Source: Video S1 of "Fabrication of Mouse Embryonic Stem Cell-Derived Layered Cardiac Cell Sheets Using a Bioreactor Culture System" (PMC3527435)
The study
The authors seed single mouse embryonic stem (ES) cells into a stirred suspension bioreactor without leukemia inhibitory factor, so that they can form embryoid bodies (EBs, cell aggregates), and test culture conditions for cell expansion and heart muscle differentiation.

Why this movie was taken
It is part of the basic description of the culture system. It shows EBs in the culture vessel, described in the text at 3 days of culture. The cells at this step are probably the EMG7 line (EGFP under the α-myosin heavy chain promoter) in a 100-ml vessel with a two-bladed pitched turbine; the caption does not state the line or vessel. The stirring speed in this clip is not stated. The view is a single panel, apparently ordinary transmitted light with no fluorescent marker, recorded with a Keyence motion analyzing microscope and CCD camera. Frame interval, playback speed and scale are not given.

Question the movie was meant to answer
How do the EBs move and how are they distributed in the medium while the vessel is stirred?

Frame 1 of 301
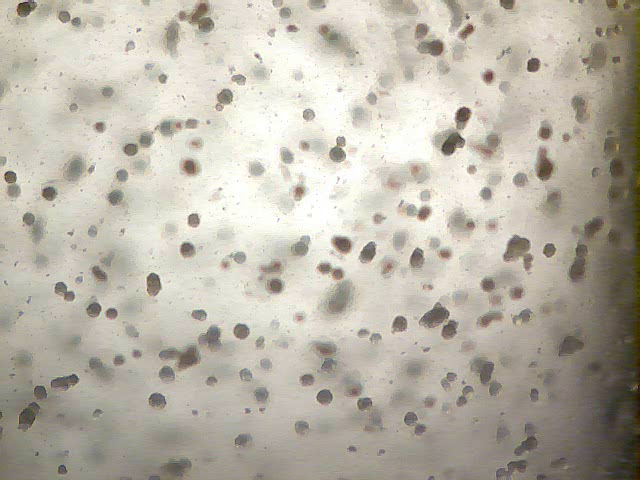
Mouse ES cells seeded singly without leukemia inhibitory factor have built embryoid bodies, which now hang throughout the medium as separate aggregates. In other work, ES cells adhere through E-cadherin, and the aggregates then grow by division and by merging, while loss of the factor lets cells leave pluripotency toward the germ layers, including heart muscle precursors. Stirring has to balance two needs: enough flow to lift the EBs, renew oxygen and nutrients at their surfaces and limit clumping, but not so much shear that cells are damaged or kept from aggregating. The movie tests whether the flow achieves that suspension.

At about day 3, most EBs are compact, rounded and dense enough to block transmitted light, as expected of tightly adherent cells. Sharp and blurred EBs occur together, so they occupy many depths of the vessel, with no obvious settled layer in this field. Sizes vary, and some EBs are paired or lobed; these are probably fusing aggregates, although EBs at different depths can overlap in projection. The fine specks between them are probably single cells, small clumps or debris from dead cells. One frame cannot show speed or direction, and nothing here reports cardiac differentiation.

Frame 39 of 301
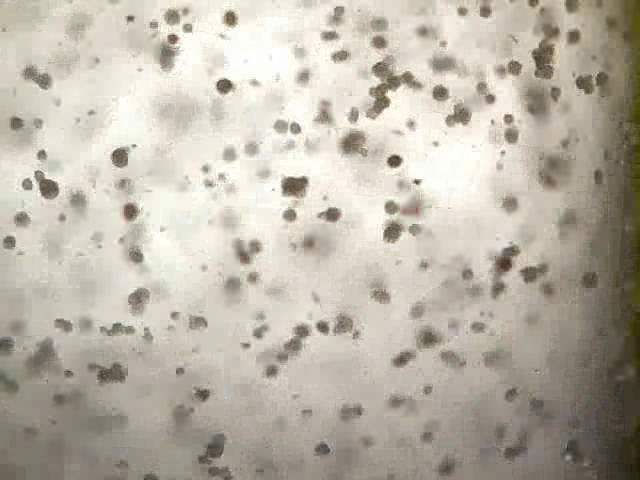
The stirred medium is carrying the embryoid bodies as a passing stream: they sweep across the field away from the vessel wall, sinking slightly, while others enter from the wall side. One large lobed EB crosses most of the view at a fairly even pace. ES cell aggregates have no means of swimming this way, so the motion is the fluid's, probably circulation around the impeller, with some of the downward component from pitched blades or gravity. EBs do not all keep the same pace; some blurred ones initially lag well behind, as expected if flow speed varies with depth.

That lobed EB keeps its outline as it travels, and a branched chain of EBs entering near the wall also stays together. This strengthens the case that some of these aggregates are truly joined, probably by cell adhesion, rather than overlapping in projection. No fusion or break-up is evident. EBs remain spread through the field, so the flow is holding them in suspension here.

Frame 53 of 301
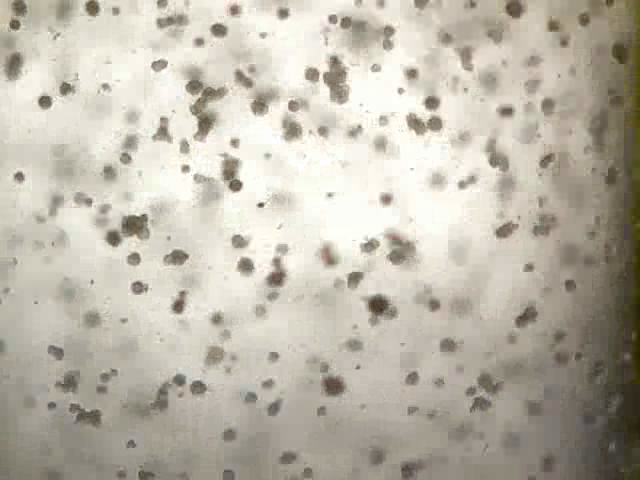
The embryoid bodies are still being carried away from the vessel wall, and their descent now looks like a downward current more than settling under their own weight. Another large lobed EB, which followed the first into view, and two much smaller EBs below it shift and sink by nearly the same amount, whereas heavier aggregates settling freely should drop faster. A tiny dark speck, probably a small clump or debris, also keeps pace with a neighbouring round EB.

The current is not uniform. A clump low in the field and far from the wall sinks more than it moves sideways, while the branched chain higher up travels mostly sideways. Such differences expose EBs to shear and can bring them together: one compact EB catches up with a blurred one until they nearly overlap, but contact is unproven. The chain stays joined while its outline shortens, probably by rotating or bending, which suggests its links withstand this flow.

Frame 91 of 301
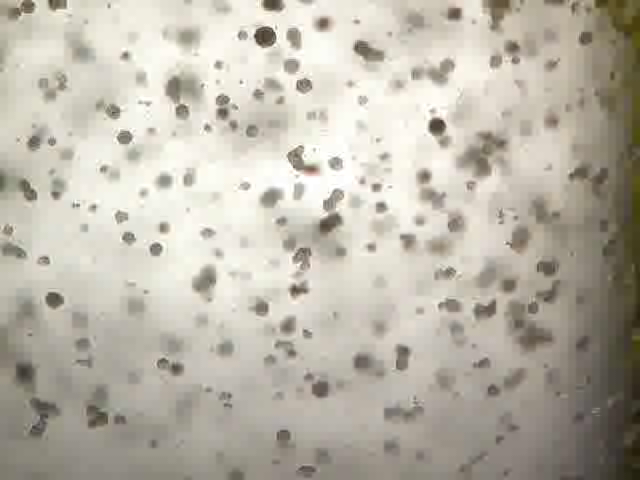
The circulating medium has replaced almost the whole population of embryoid bodies in view. The large clover-shaped EB and the branched chain have been carried out away from the wall, while others entering from the wall side keep the field similarly crowded, so the flow is renewing this region without visible settling.

The EBs do not follow one uniform current. The clover-shaped EB travels high and almost level, outpacing a compact EB beneath it, and an EB lower still moves sideways slowest and sinks out of view. A two-lobed EB that starts nearer the wall first rises, then levels off and dips slightly as it blurs, probably through a change of depth. The downward current I described earlier is therefore local.

The sideways drift is also weakening: a typical EB advances about 16 pixels between new images here, against about 20 at the start. Most frames come as repeated pairs, and a short run without repeats midway only looks like a surge. The clover-shaped and two-lobed EBs travel intact, so their cells probably adhere firmly enough to withstand this shear; I see no definite fusion or break-up.

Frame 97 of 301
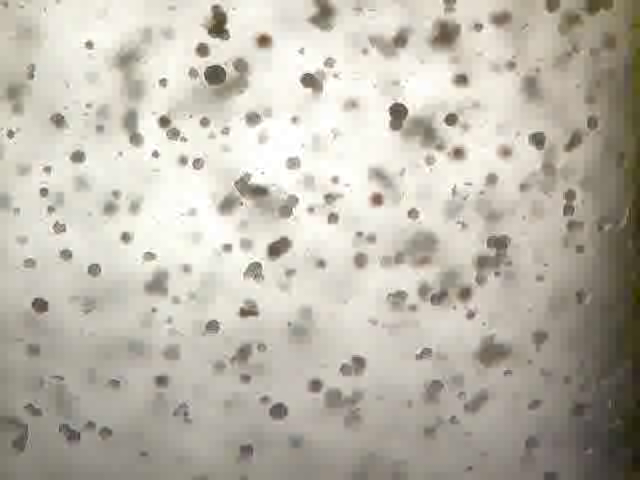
The stirred medium still carries the embryoid bodies away from the wall, but as several crossing currents, as expected of three-dimensional circulation around an impeller. A large, dense round EB high in the field travels sideways while clearly sinking, and other EBs come down from above it. A dark EB with a smaller partner, nearer the wall, rises instead, as does a branched clump beside it. Stirring must be supplying that lift, since EBs should be denser than medium.

Low in the field, one compact EB barely advances while a similar one just above travels several times farther, probably because they lie at different depths. Such velocity differences can turn aggregates: the smaller partner swings beneath the dark EB, consistent with a joined pair rotating, though overlap remains possible. I see no definite fusion or break-up.

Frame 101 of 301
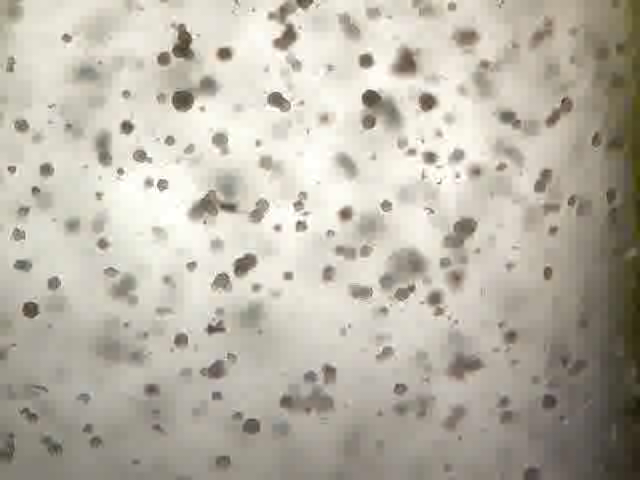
The stirred medium now carries many embryoid bodies over a shared arch. EBs on the wall side, including a short stacked pair, rise as they move away from the wall, whereas those farther in descend, among them the large round EB and a dense two-lobed one. This suggests that part of the crossing motion is one current turning over, probably within the impeller's circulation. Depth still matters: a blurred EB high in the field sinks past rising ones, and a few EBs far from the wall advance only about a third as far as their neighbours.

The dark EB keeps rising while its smaller partner stays level, and a gap opens between them. I previously favoured a joined pair rotating; passing EBs at different depths now look likelier, although shear breaking a weak contact is possible. The dense two-lobed EB travels intact, consistent with firmer cell adhesion. No settling or fusion is evident.

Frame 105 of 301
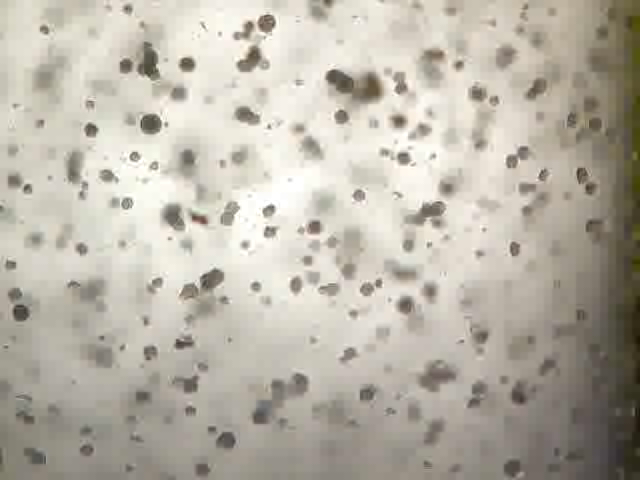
The stirred medium keeps the embryoid bodies moving over the same arch, so this turn in the flow looks stable for now. EBs on the wall side still rise as they move inward, while the large round EB and the dense two-lobed one, already past the crest, keep sinking. One compact EB far from the wall advances only about a quarter to a third as far as most, consistent with slower flow at its depth.

The dark EB keeps rising away from its former small partner and the gap widens, which further favours two EBs at different depths. A compact, sharp EB comes down steadily from above until it and the rising dark EB make one two-lobed outline. Their opposite vertical motions favour a crossing; contact is possible, but adhesion is unproven. A blurred, elongated EB stays just behind the dark one, and a broad, triangular EB sinks toward them from above but stays blurred, so it probably lies at another depth. The short stacked pair on the wall side tilts while staying together, as a joined pair would. No settling or break-up is evident.

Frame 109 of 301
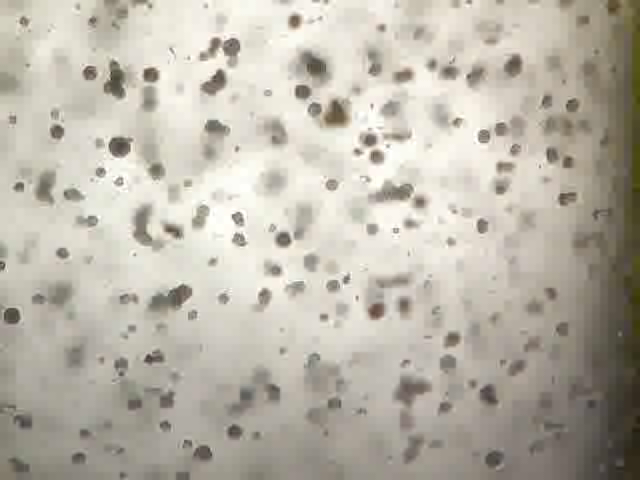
The flow now parts the two embryoid bodies whose outlines had merged, so their meeting did not become a lasting attachment. Each simply continues on its earlier course: the compact, sharp one keeps sinking, while the dark one keeps rising and blurs until a clear gap separates them. They were probably crossing at different depths, although a brief, weak touch that shear undid cannot be excluded. The triangular EB keeps sinking and comes close to a small round EB rising beneath it, another possible encounter, with adhesion unproven.

The short stacked pair on the wall side behaves differently: it tilts further as it rises but keeps its spacing, which strengthens the case for a joined pair turning in shear. A dark two-lobed EB farther in lengthens into a crescent, through rotation or separation of overlapping EBs.

The arch persists, with EBs rising on the wall side and sinking farther in, and the slow compact EB still lags. I see no settling or definite fusion.

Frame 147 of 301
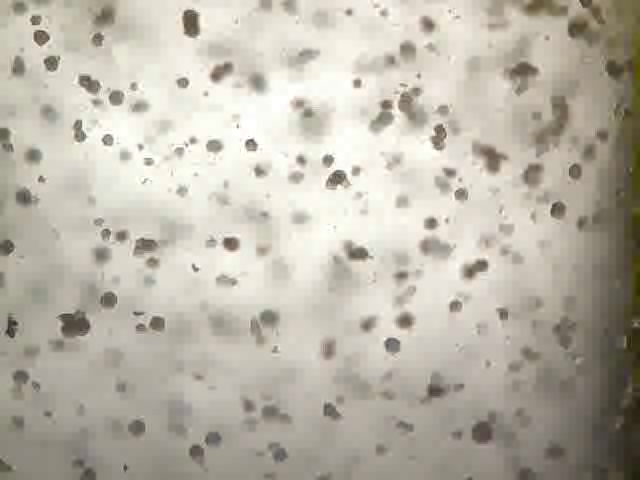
The stirred medium sweeps a further set of embryoid bodies inward and down while lifting others beside them, so circulation still turns the population over. The balance is tipping from sinking to rising: just over half the moving EBs sink at first, and just over half rise by the end, while the sideways drift eases further, to about 13 pixels per new image. The triangular EB tests what encounters achieve here: the small round EB near it keeps rising and passes clear, so that meeting produced no attachment. Shear may leave neighbours too little time to adhere, or the two may simply have lain at different depths.

The triangular EB then sinks steadily far from the wall and sharpens into a multi-lobed body, probably several EBs joined by cell adhesion. It stays intact throughout. A much smaller round EB travels beside it, and the lobed one sinks only modestly more, so the downward current probably carries both, with a small settling contribution possible.

Near the wall, a large round EB low in the field still rises, while a blurred, curved aggregate higher up descends, so rising flow is not uniform there. EBs remain dispersed, with no settled layer or definite fusion.

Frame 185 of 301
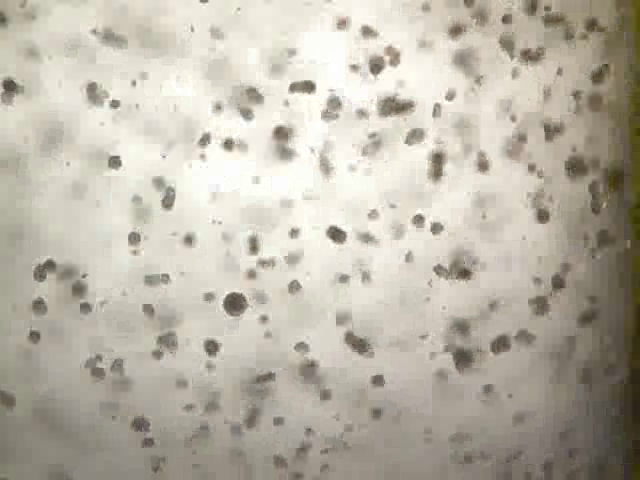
The stirred medium now lifts even the heaviest-looking embryoid body, which is a stringent test of suspension. The large round EB near the wall climbs from low in the field as it moves inward, with its rise flattening toward a crest, and a two-lobed EB behind it climbs too. Larger aggregates of similar density should settle fastest, so the upward current must exceed this one's settling speed. About two thirds of the moving EBs now rise, although the sideways drift has weakened to some 12 pixels per new image.

Farther in, a dense two-lobed EB sinks steadily and leaves the field, as does the multi-lobed triangular one. Rising near the wall and sinking farther in support the persistent arch, probably part of the impeller's circulation.

The curved aggregate high near the wall travels only about half as far as the large EB and straightens in outline into an upright rod, probably by rotating in shear, although bending is possible. A rod-like EB farther in rises past its level, so depths still differ. I see no settled layer or definite fusion or break-up.

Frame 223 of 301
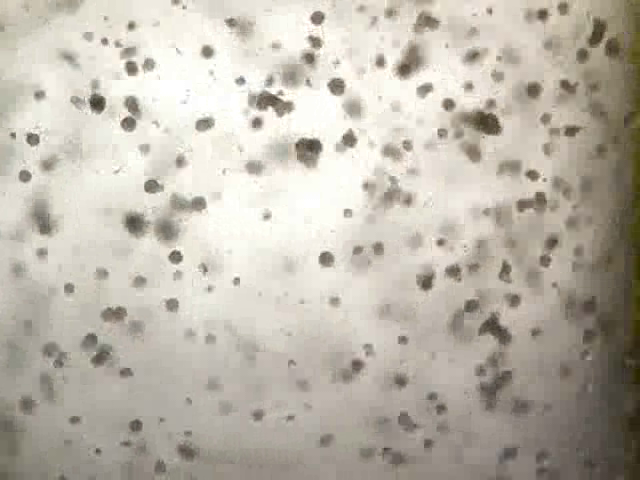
The stirred medium still holds the embryoid bodies aloft, but its sideways drift is fading, to about 9 pixels per new image, less than half its pace at the start, and the flow fans out vertically. The large round EB levels off and leaves the field inward at a nearly even pace. A dense two-lobed EB above it climbs steadily even far from the wall, while a compact EB below it sinks. The rising-then-sinking arch I described therefore no longer fits: about three quarters of the moving EBs now rise. A slowing impeller could reorganize the circulation this way, but that is a guess.

The upright rod advances only about half as far as the large EB, tilts and becomes a broad, compact clump. This continued turning favours tumbling in shear over bending, although overlap with another EB could contribute. A lumpy, elongated aggregate ahead of it stays intact, as firm cell adhesion would predict.

Nearer the wall, a compact EB catches up with a blurred, elongated one until their outlines merge; adhesion is unproven. Branched clumps rise below them, and no settled layer is evident.

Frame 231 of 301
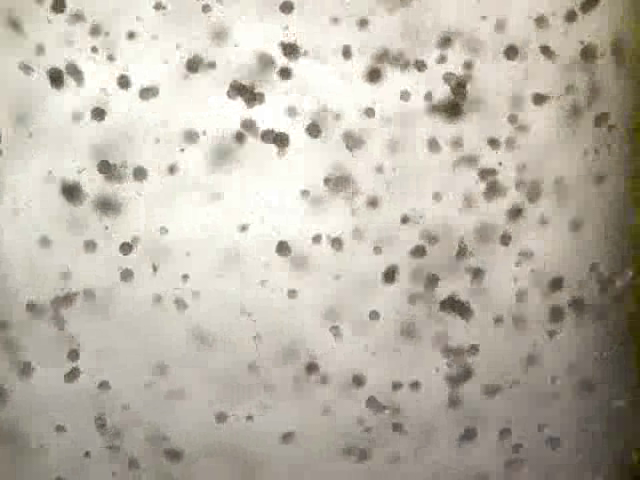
The stirred medium now carries two intermixed streams of embryoid bodies, and flow, more than weight, sorts them. Many large or compact EBs, including the lumpy elongated one and the branched clumps nearer the wall, rise as they move inward, while a few small EBs among them advance more slowly and sink. Gravity alone would sink the larger ones faster, so the streams probably lie at different depths.

The clump I took for a tumbling rod stretches sideways, and a blurred EB moves ahead and clear of a dark, two-lobed remainder. My tumbling account therefore looks too simple: overlap probably contributed, though shear parting a weak contact is possible. The merged outline nearer the wall likewise becomes L-shaped as sharper lobes appear above its blurred part, which gives no support for lasting attachment.

Farther in, a blurred EB parts from one round neighbour and overlaps another, again probably crossing in depth. The lumpy aggregate stays intact, consistent with firm adhesion.

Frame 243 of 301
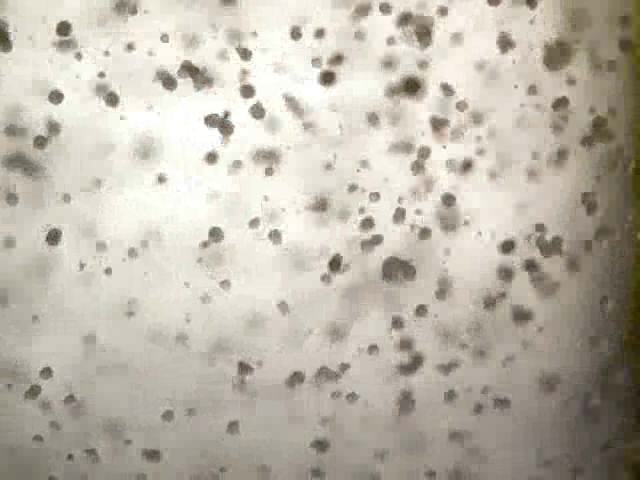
The stirred medium keeps lifting most embryoid bodies on the wall side as it carries them inward, while a looser set low in the field and far from the wall advances only about half as far and sinks. Upward flow is therefore strong but local.

The large lumpy EB rises clearly and turns from an oblique, elongated outline into a compact, lobed one without losing pieces, as expected of firmly adherent cells rotating in shear.

Other groupings do not last. The L-shaped outline comes apart: its sharper lobes rise about twice as far as the dark, blurred EB beneath them, so overlap at different depths was probably the cause, though a weak contact pulled open is possible. An upright rod forms near the wall and soon breaks up into separate bodies, again more like EBs lining up than joining. Farther in, a small round EB rises behind a similar one until the two make a single outline; nothing yet shows adhesion.

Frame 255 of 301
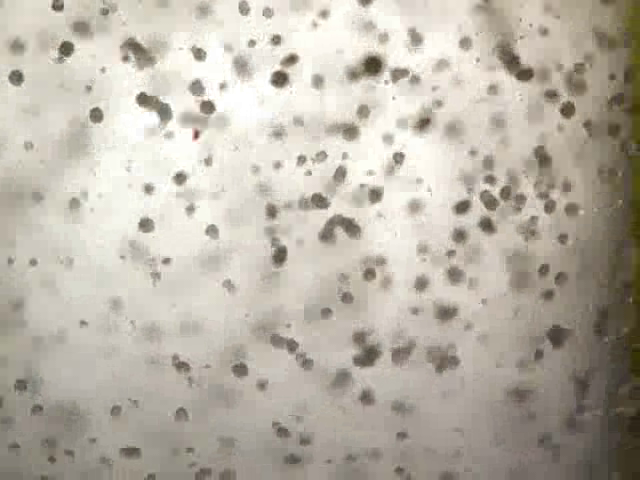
The stirred medium lifts and turns the large lumpy embryoid body, revealing its structure. As it climbs inward, its compact outline steadily opens into a horseshoe with two limbs joined across the top, and no piece is lost. This is probably a curved chain of adherent EBs tumbling into a face-on view, though some flexing under shear is possible. Fusing cell aggregates in other work tend to round up as cells maximize adhesion, so its limbs suggest incomplete merging.

Looser groupings keep rearranging. Near the wall, one crowded clump resolves into several separate EBs, while a compact EB rises beneath a blurred aggregate until they form an oblique rod, with adhesion unproven.

Low in the field, a few EBs farthest from the wall still sink slowly, but others nearby now travel level or rise slightly. The sinking region I described is therefore patchier than it looked. A dense angular EB also rises from the wall side, and no settled layer appears.

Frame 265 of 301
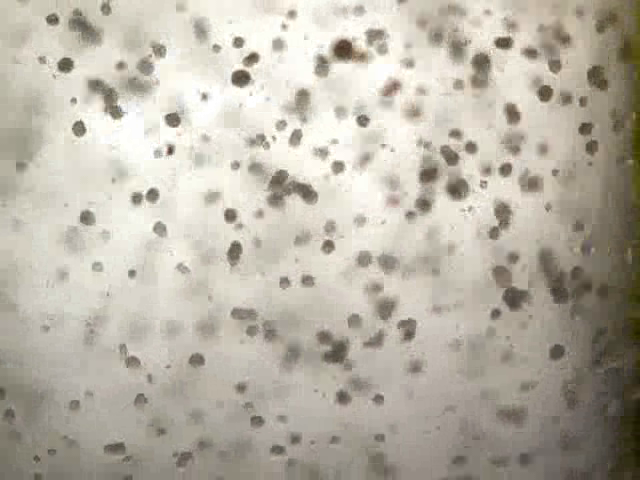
The stirred medium keeps lifting embryoid bodies on the wall side, and its current can carry them together without scattering them. A loose group of round EBs climbs inward with its spacing largely kept, so these neighbours share a local flow but do not visibly join. The dense angular EB climbs with similar steepness, again showing lift exceeding settling.

The horseshoe's arch opens further as it rises in one piece, supporting firm adhesion along the chain. It closes on a slower-rising two-lobed EB above until their outlines overlap; contact is possible, but adhesion is unproven. The oblique rod near the wall comes apart as its compact EB moves up and clear, probably having only overlapped the blurred aggregate.

Far from the wall, several compact EBs high in the field now sink, while many low ones travel level or rise slightly. Sinking is therefore not tied to the lower region, as I had suggested; it probably follows shifting currents at different depths.

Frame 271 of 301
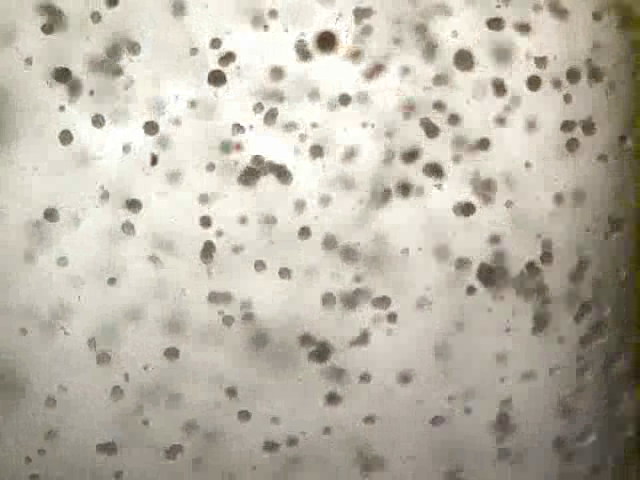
The stirred medium still lifts embryoid bodies near the wall while those farther in travel at very different rates, so most meetings remain brief crossings. Several dark EBs climb inward with their spacing largely kept, and the dense angular EB climbs while a paler EB overlapping it moves ahead and clear. Far from the wall, one compact EB hardly advances and sinks as a blurred chain overtakes it from behind, and two round EBs close into a single outline; both probably overlap at different depths, though brief contact is possible.

The main arch of the horseshoe rises intact, but the two-lobed EB now lies across its outer limb, so that limb's attachment cannot be judged. The limb also appears to start sliding outward along the crowd, which one rigid piece would not do. An upright, lobed group nearer the wall shortens and becomes a sideways two-lobed body, as a joined aggregate tumbling in shear would, although passing EBs could mimic this.

The lowest EBs creep inward at roughly a third of the horseshoe's pace yet stay level or rise slightly, so no settling shows even where the flow is slow.

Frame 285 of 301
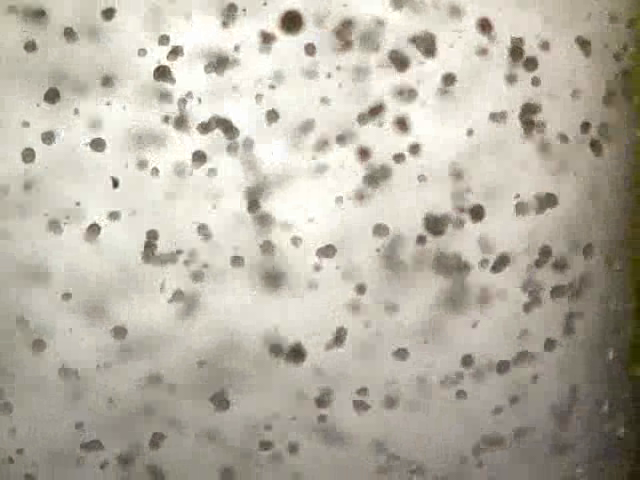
The flow now sorts out the crowd at the outer end of the horseshoe, and the aggregate proves less unified than it looked. The two-lobed embryoid body that overlapped it comes apart: its dense round lobe rises less than half as far as the arch and emerges beneath it, while its smaller lobe stays against the arch's outer end. The blurred limb of the horseshoe appears to slide ahead of the arch, farther from the wall, until a gap opens. Because the bodies overlapped for several images, these identities are probable only. The limb may have lain at another depth all along, or shear may have broken a weak link, so my claim that the whole horseshoe was one firmly adherent piece was too strong. The main arch stays together.

A new encounter follows. A blurred, elongated EB rises steeply beneath a two-lobed EB moving almost level, until they make an L-shaped outline; earlier outlines like this came apart, so adhesion is unproven.

Near the wall, dense EBs climb steeply while a blurred neighbour moves farther inward with less lift. High up and far from the wall, EBs sink, whereas many low ones creep inward nearly level, so suspension persists without visible settling.

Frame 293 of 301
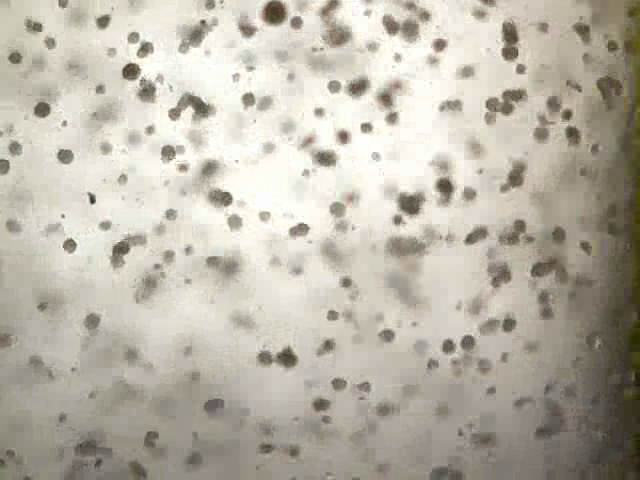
The stirred medium keeps redistributing the embryoid bodies, and its uneven flow now separates some neighbours while crowding others. The dense round EB that crossed the horseshoe moves inward with the arch but rises only about a quarter as far, so their gap widens, as expected of a passer-by rather than a joined piece. The main arch stays together, but the small round EB at its outer end begins to droop relative to it while still touching in outline; this could be hinging on a weak link or another slow crossing.

In the new L-shaped outline, the blurred, elongated EB keeps rising past its partner, favouring another crossing, though a joined pair turning could look similar. Nearer the wall, a compact cluster opens sideways into several lobes, through tumbling or loss of overlap.

Lower down, one compact EB advances nearly twice as far as the EB ahead, closing most of their gap; this could bring them into contact, but adhesion is unproven. Some of the lowest EBs almost stall and drift slightly down, so lift there is weak, yet no settled layer appears.

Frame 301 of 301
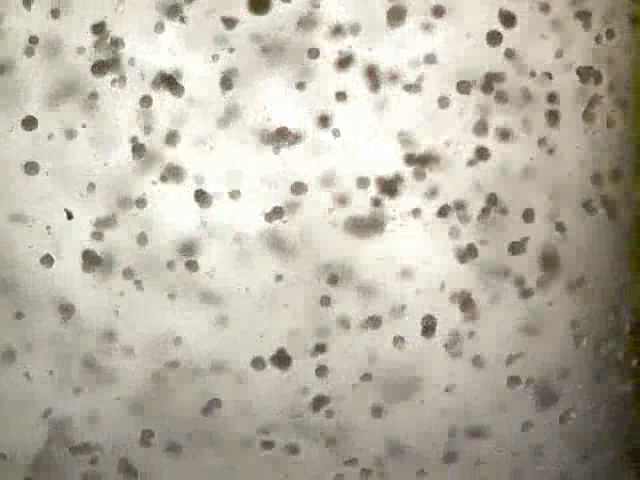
The medium keeps lifting embryoid bodies from the wall side, even the large dark one now leaving at the top, while several EBs far from the wall sink and some of the lowest almost stall. The sideways drift is now only about a third of its pace at the start, yet most moving EBs still rise, so suspension here rests on circulation rather than uniform lift.

The compact EB closing on its neighbour catches up and ends directly above it, giving an upright two-lobed outline. Contact is possible, but depth overlap could look the same. The L-shaped outline appears to have parted, with its blurred EB now clear of the two-lobed one, again favouring a crossing. By contrast, a dense lumpy EB and its small companion rise with their spacing unchanged, through weak attachment or shared flow. The horseshoe loses its round outer EB, which drops behind the rising arch until a clear gap opens, so that EB was overlapping or only weakly held. The arch itself turns into a compact outline, consistent with adherent EBs tumbling, although other EBs overlap it.

Across the movie, the EBs stay dispersed with no settled layer in view, though the vessel floor is not identifiable here. No encounter proves fusion, and differentiation cannot be judged.

